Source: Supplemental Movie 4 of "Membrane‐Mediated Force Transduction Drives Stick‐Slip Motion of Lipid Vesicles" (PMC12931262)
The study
There are no cells. The authors enclose one ferromagnetic particle (nominal radius 4 µm) in a giant unilamellar lipid vesicle, rotate it with a 10 mT rotating magnetic field, and test how internally generated flow and a fluid membrane act on each other.

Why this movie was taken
It belongs to the experiments on vesicles with two coexisting membrane phases (DOPC/DPPC/cholesterol), which start with two domains (Janus). Epifluorescence, one grey channel: rhodamine-DHPE labels the liquid-disordered (Ld) phase, so Ld is bright and liquid-ordered (Lo) is dark. The particle is unlabelled and at best faintly visible as a dark spot. The field rotates about the x-axis, parallel to the substrate; the particle slides along the inner membrane. The text cites this movie for rotation above 2 Hz; the matching figure uses 5 Hz, but the exact value here is not stated. Single panel; printed clock 0.0 to 127.4 s; scale bar 25 µm.

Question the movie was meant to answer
Does the arrangement of the membrane domains change while the particle is driven, and if so, how and when?

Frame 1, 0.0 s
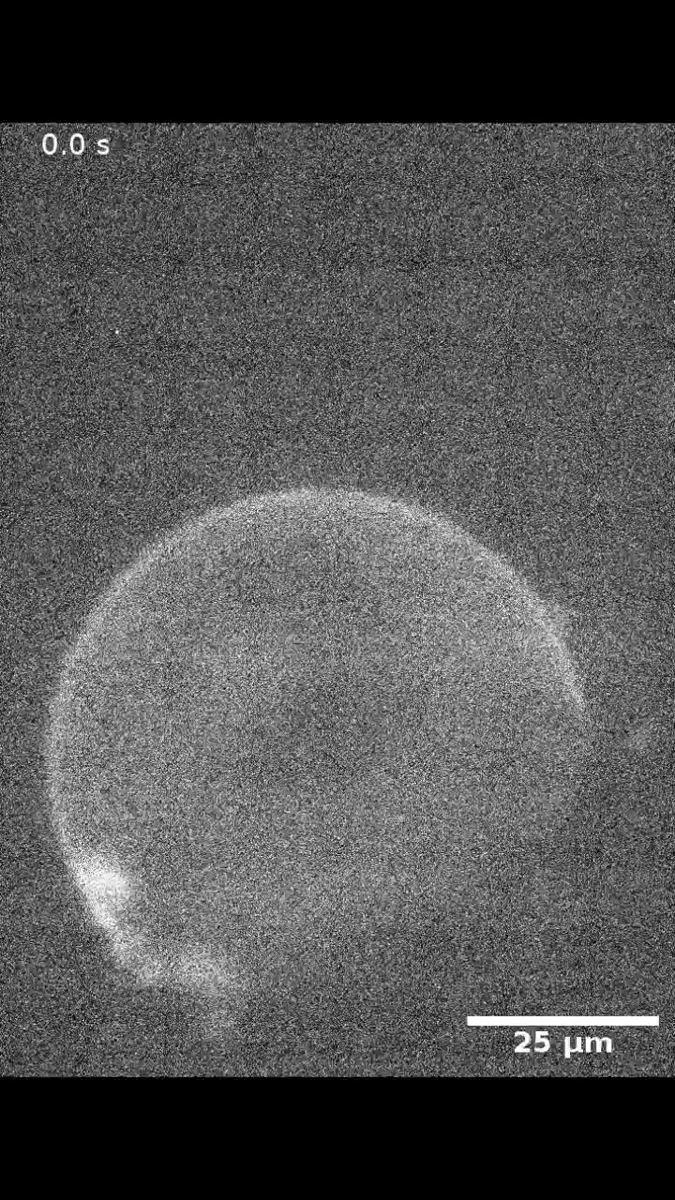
This is a cell-free model membrane: a single lipid bilayer of DOPC, DPPC and cholesterol closed around water and one magnetic particle. At this composition the lipids demix into a loosely packed, fluid Ld phase, which takes up rhodamine-DHPE, and a tightly packed, more viscous Lo phase rich in saturated lipid and cholesterol, which excludes it. Every stretch of boundary between them costs energy (line tension), so domains normally merge until two remain, the Janus state. Because both phases are liquid, a particle rotating against the inner leaflet should drag lumen fluid and lipid with it. The experiment asks whether that shear can move, stretch or break up domains against line tension, which would pull them back together.

At the start the membrane looks consistent with two large domains. Ld forms a continuous labelled rim from the lower left over the top to the right flank of this roughly 70 µm vesicle, then ends abruptly; the lower-right contour is nearly unlabelled, as expected for Lo. No small domains can be resolved, although the noise and out-of-focus light could hide them. The intense patches at the lower left are probably extra lipid, such as folded membrane or attached small vesicles, rather than a separate phase. The particle cannot be identified, and one frame cannot show whether it is already rotating.

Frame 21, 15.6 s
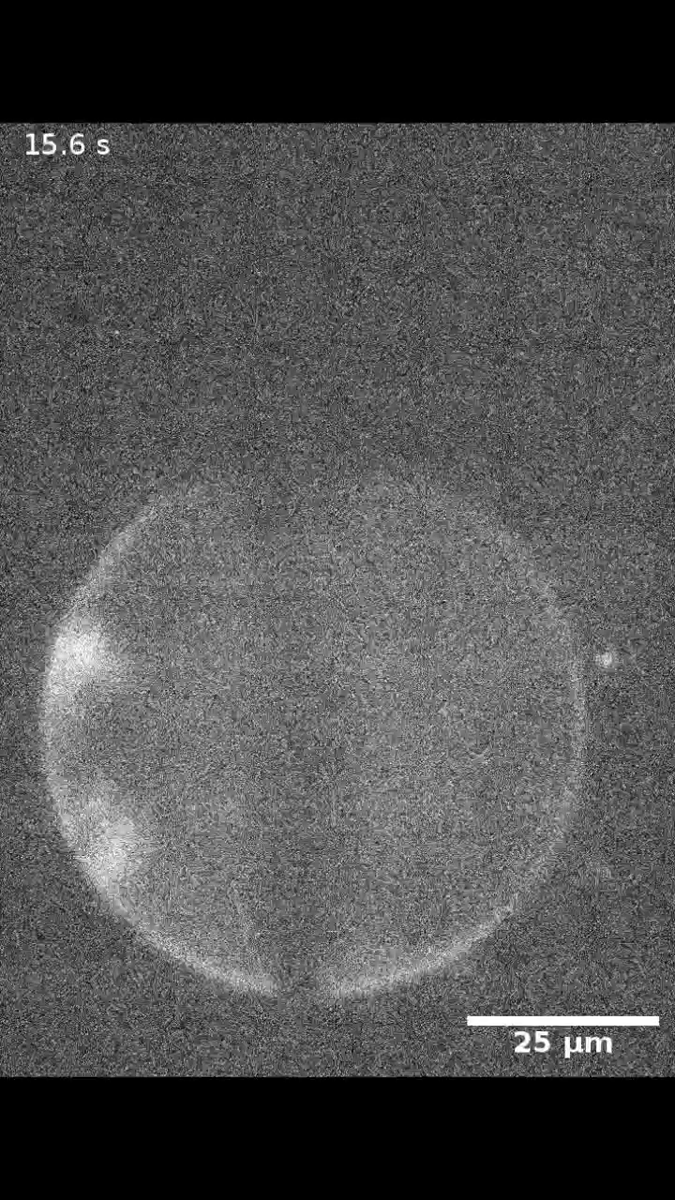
The drive has set the vesicle and its membrane in motion. Vesicle and lipid-rich patches hold their places for the first 2.6 s; by 3.9 s the vesicle begins to climb, about 5 µm by 15.6 s, and the patches begin moving up the left flank. The upper one covers roughly 25 µm relative to the vesicle (about 2 µm/s), with the lower one lagging so that their spacing grows from about 18 to 27 µm. As passive tracers, they suggest that the membrane is being sheared and not simply carried round as a rigid shell.

The domains rearrange too. Ld closes over the formerly dark lower-right flank by about 12 s. A rounded, less labelled area, probably Lo on one of the two overlapping faces, shifts from the middle of the vesicle toward the bottom between about 6.5 and 13 s and is then drawn into a dim vertical stripe. The rim opens a gap at the top from about 10 s and a narrow one at the bottom by 15.6 s, at the two ends of the stripe. A single round Lo cap would normally interrupt the rim once, so Lo is probably being stretched into a band, although a split cannot be excluded. The particle remains unidentified, so its role is inferred.

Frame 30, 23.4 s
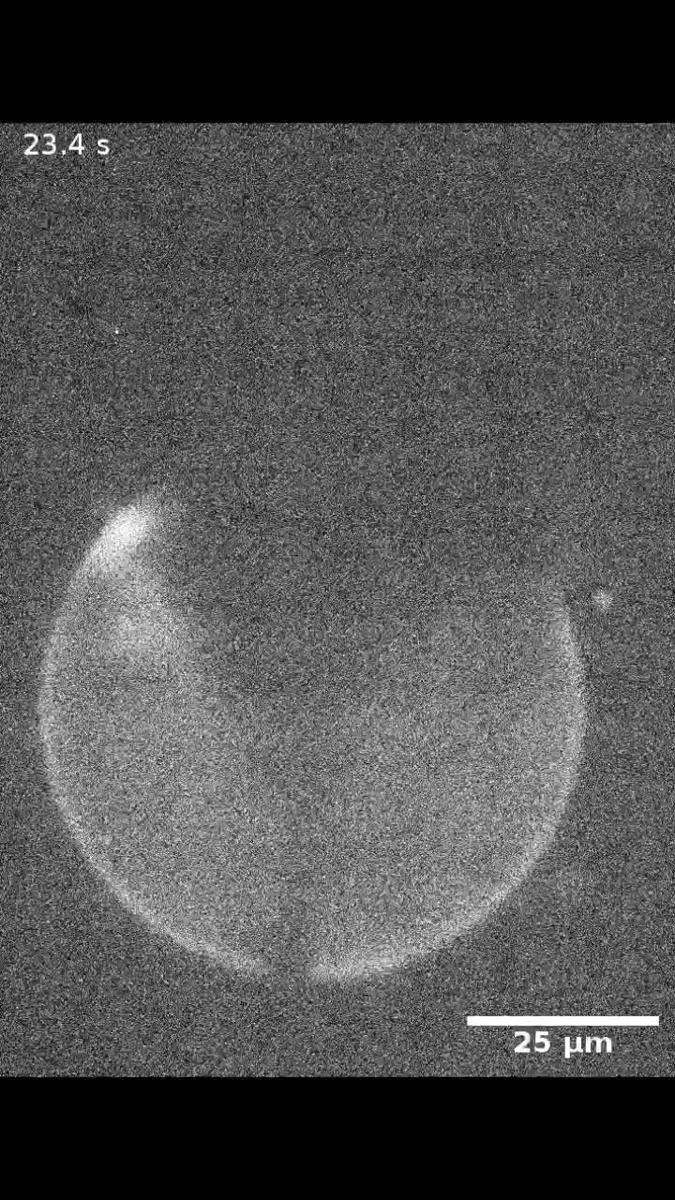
The driven flow is now deforming the Lo phase as one large domain, with no sign of it breaking into pieces. Between about 15.6 and 19.5 s, Lo spreads over the top and down the middle of the vesicle. It becomes a wedge that tapers toward the persistent gap at the bottom, while Ld keeps both flanks. The change then slows, although the right-hand Ld rim, after a slight recovery, is retreating again by 23.4 s. The unlabelled top is probably still intact Lo membrane, because the remaining Ld arcs fit the same vesicle outline. Lo probably came from the poorly visible far side, since advection moves lipid without converting one phase into the other.

The lipid-rich patches again show uneven flow. Both move up, but the lower gains on the upper, halving their spacing to about 13 µm. Flow along the midline with return flow on the flanks could explain the taper, though the particle is still unseen.

The two rim gaps now look more like the two ends of one stretched Lo domain than like two domains.

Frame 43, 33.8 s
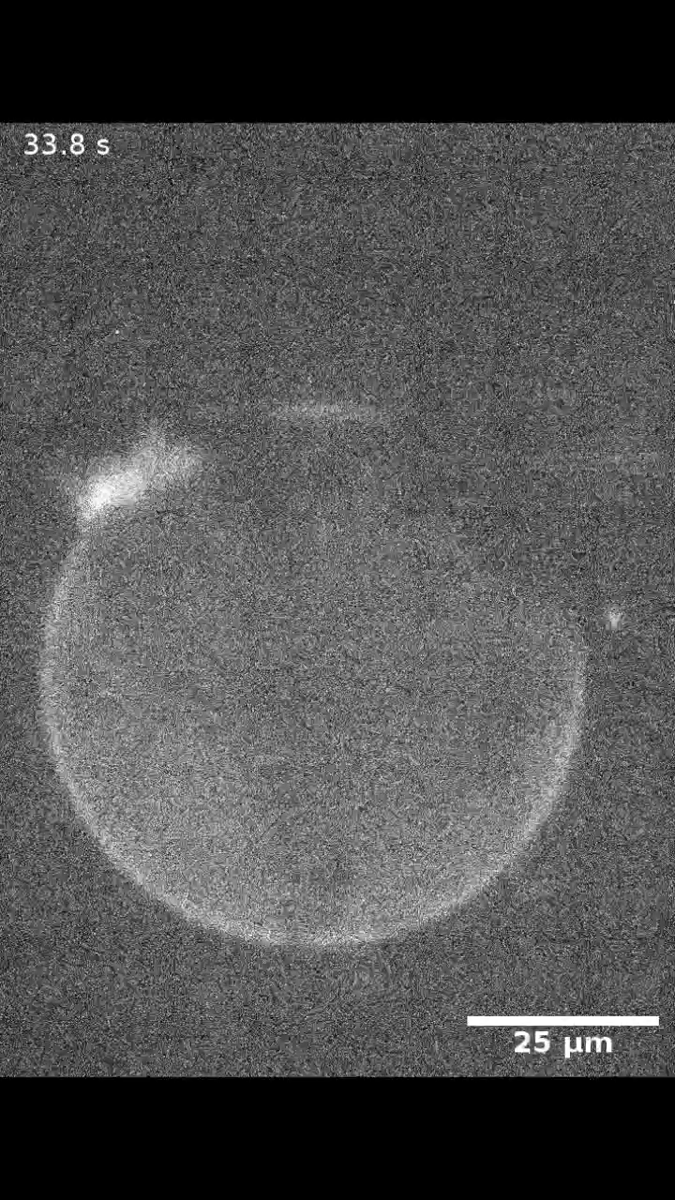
The sheared Lo domain is changing layout again. Until about 26 s, Lo still narrows to a stripe reaching the bottom gap, while the right-hand Ld edge retreats. That edge then recovers until about 30 s and retreats again, so the membrane swings back and forth about 8 s apart rather than moving steadily. The stripe blurs from about 30 s, and by 33.8 s Ld bridges the bottom. A faint Ld arc also appears at the top, apparently flanked by unlabelled stretches. Ld has probably been carried there from an unfocused face, cutting into or across Lo, but a single view cannot show whether Lo has actually split. The arc fits the roughly 70 µm outline, supporting an intact bilayer around the Lo-rich top.

The upper lipid-rich patch now nearly stalls at the left Ld edge, and the lower one runs into it, suggesting converging flow or a stagnation point rather than rigid rotation. The vesicle itself climbs a further 4 µm perpendicular to the field's rotation axis, as expected if the drive also makes it roll or creep along the substrate, although drift is possible. The particle remains unseen.

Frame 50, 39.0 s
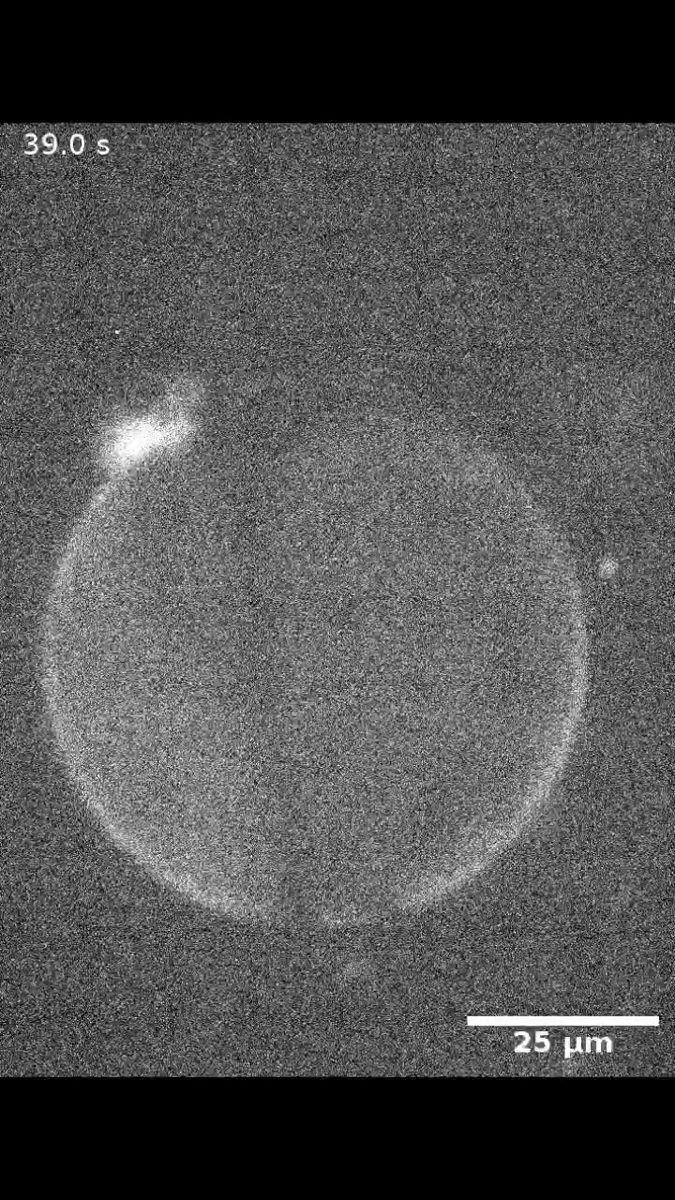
The flow has swept a broad sheet of Ld across the Lo-rich upper right, drawing Lo out into a band again. The Ld arc seen at the top at 33.8 s was probably its leading part. By 35-36 s, Ld occupies a wedge below the top, with a nearly straight oblique edge toward the right flank. This edge then bulges outward, and by 39.0 s its rounded front lies just short of the upper-right contour, which is still largely unlabelled. The bottom Ld bridge reopens after about 37 s, leaving a faint Ld fragment there, and a dim Lo stripe runs from it to the gap beside the lipid-rich patch. This resembles the layout near 15.6 s, hinting at recirculation that brings patterns back, though one recurrence does not establish a cycle.

The two lipid-rich patches compact into one mass that rises about 7 µm, partly because the vesicle climbs about 3 µm the same way. A speck just outside the vesicle also rises about 7 µm, so the membrane may be dragging external fluid. The particle remains unseen.

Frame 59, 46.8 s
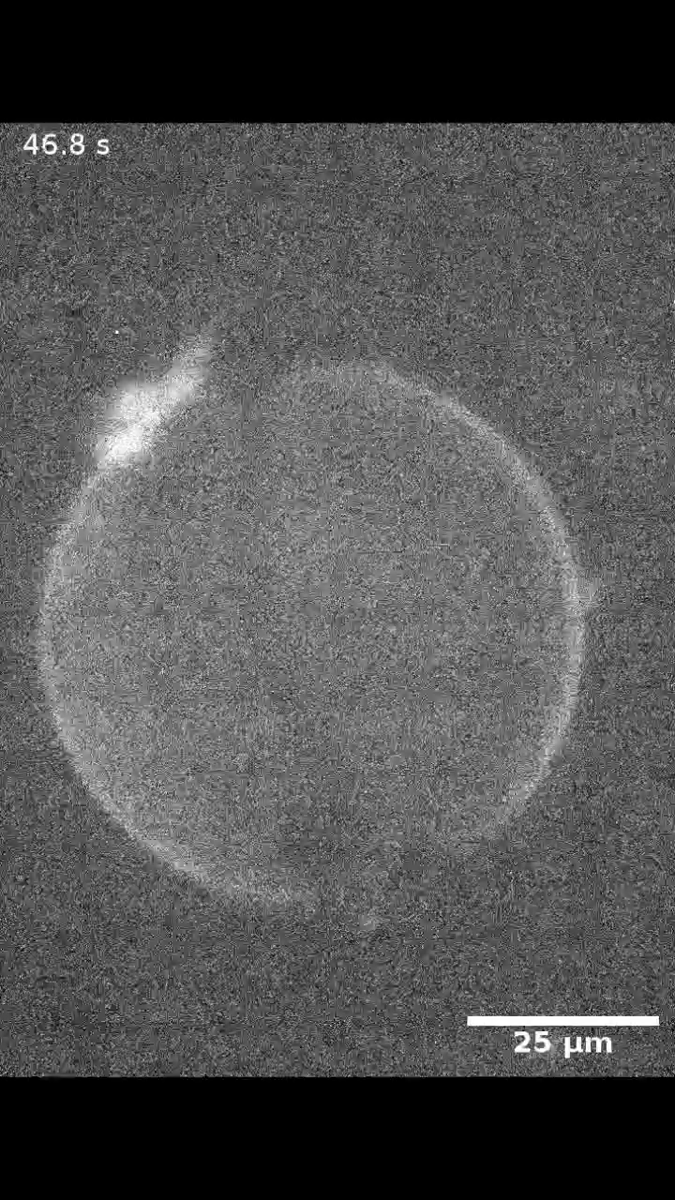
The flow along the left flank briefly reverses, so the membrane is not being carried round in one steady direction. From about 40 to 42.9 s the brightest part of the lipid-rich mass slides back down by roughly 10 µm while the vesicle hardly moves. It then returns most of the way by 46.8 s, aided by a 2-3 µm upward vesicle shift. The mass elongates into a tailed shape, as loosely attached folded membrane might under shear. A moving particle would shift the flow pattern and could explain the reversal, but it remains unseen.

Meanwhile Ld reaches the top contour by 42.9 s and stays there, leaving a narrow Lo gap beside the mass. The bottom gap later widens as Ld withdraws up the lower-right flank, whereas the left Ld edge stays nearly fixed after 40.3 s. This unequal motion again indicates deformation of the domains, with no clear breakup. Outside specks move by different amounts and directions, suggesting external flow, though drift may contribute.

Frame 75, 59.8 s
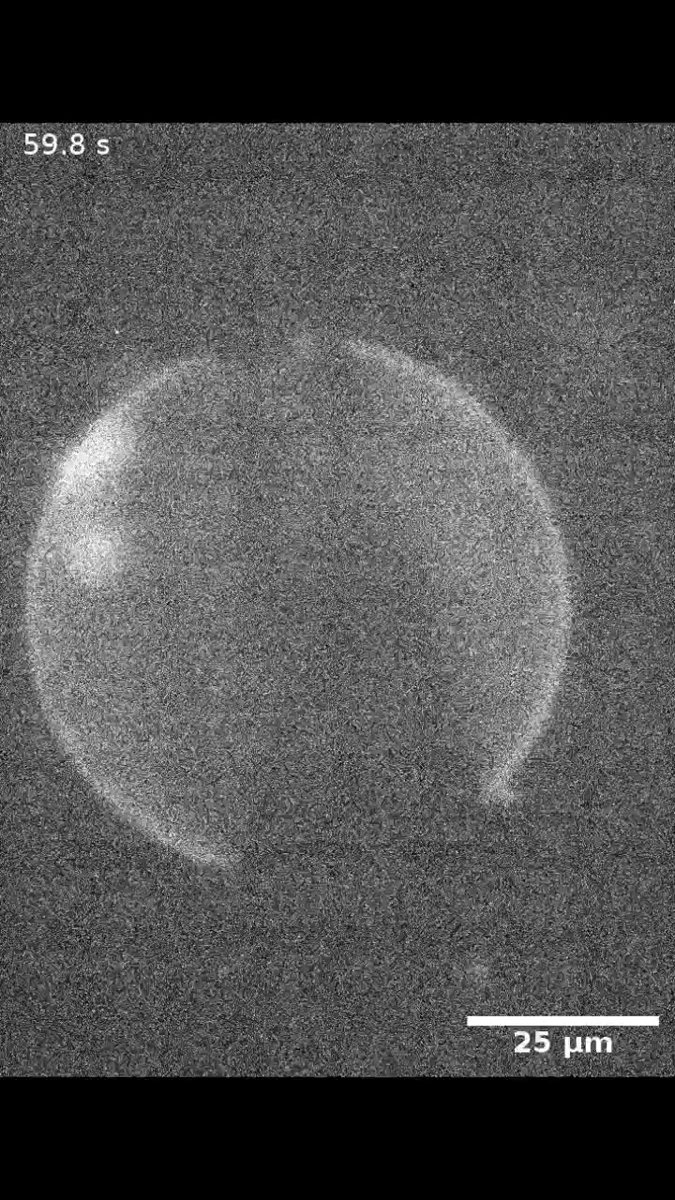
The flow now draws Lo into a band from the bottom of the vesicle to the top, leaving Ld along both flanks. The dark Lo stripe is confined to the lower midline at 49-51 s, while Ld almost closes the top. It then lengthens upward and reopens the top gap, which widens to about 17 µm by 59.8 s. At the bottom, both Ld ends withdraw until about 56 s, then partly return.

On the left flank the tracers now move down, opposite to their early ascent. The lipid-rich mass sheds its tail and separates into two patches about 11 µm apart, the lower sliding roughly 15 µm and moving off the rim onto the vesicle's face. On the right, the Ld edge withdraws up the flank until 56 s while a speck hugging the outside of the contour slides down past it, so the speck reports attached debris or external fluid rather than membrane. Downward flow on the left with Lo extending up the midline is compatible with recirculation, but paired flow on both flanks is not shown. The unseen particle may have changed position.

A faint fragment near the bottom at 56-57 s could be a small Ld island or attached lipid, so breakup remains unproven. The vesicle also climbs about 3 µm.

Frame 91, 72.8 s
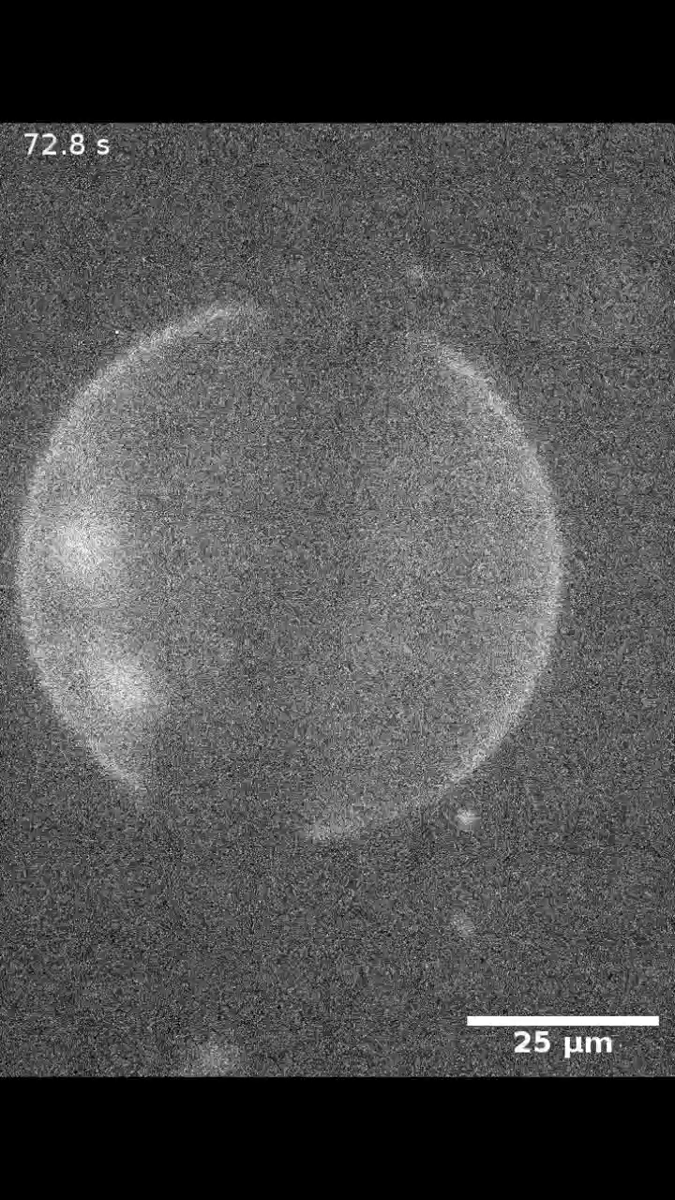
The particle-driven flow reorients the stretched Lo domain. At first Ld withdraws up the lower-right flank, leaving Lo broad there. Between 63.7 and 67.6 s a sheet of Ld then sweeps down over that side, first across the face and last along the rim, confining Lo to a narrow midline band open at both ends. The band tilts afterwards: its bottom gap moves toward the left flank while its top gap shifts right and widens from about 12 to 20 µm. At 67.6 s the top gap briefly flares to about 30 µm, as both Ld ends draw back, and has mostly recovered 1.3 s later. Advection reshapes the domains faster than line tension can round them up, and no lasting fragments appear.

The lipid-rich patches descend, the upper mainly at 64-69 s (about 2 µm/s) before both nearly stall; their spacing grows to about 19 µm. The lower-left Ld edge retreats up toward them, so flow probably converges there or carries Lo in from the hidden face. The particle remains unseen.

The vesicle climbs another 5 µm, and a nearby outside speck rises with it, so drift may contribute to the apparent tracer motion.

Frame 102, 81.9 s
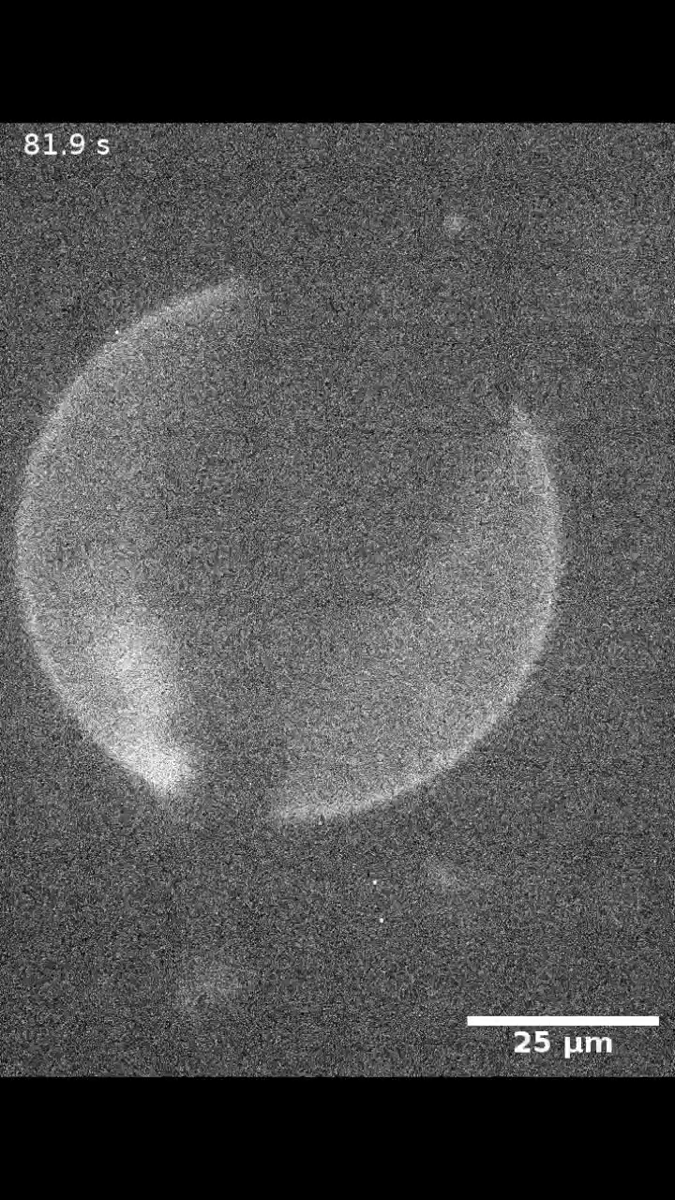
The flow now pushes the Lo domain toward the top and turns the band into a wedge. The top gap roughly doubles to about 38 µm, mostly because Ld withdraws down the right flank, while the bottom gap narrows from about 22 to 12 µm, mainly by 74.1 s. Both flanks seem to carry membrane downward, converging at the bottom and spreading apart at the top; this supports the paired recirculation suggested earlier, now from domain edges rather than outside specks. Return flow would run up the midline or the hidden face.

Motion comes in pulses. The lipid-rich patches descend until 75.4 s, stall or slip back slightly, then drop again after 79.3 s at 3-4 µm/s; the right Ld edge retreats, partly recovers and retreats with similar timing. A particle changing position could modulate both flanks, but it remains unseen. The vesicle and outside specks rise meanwhile, so drift cannot explain the descent. No clear fragments appear, and the domains stay large despite the shear.

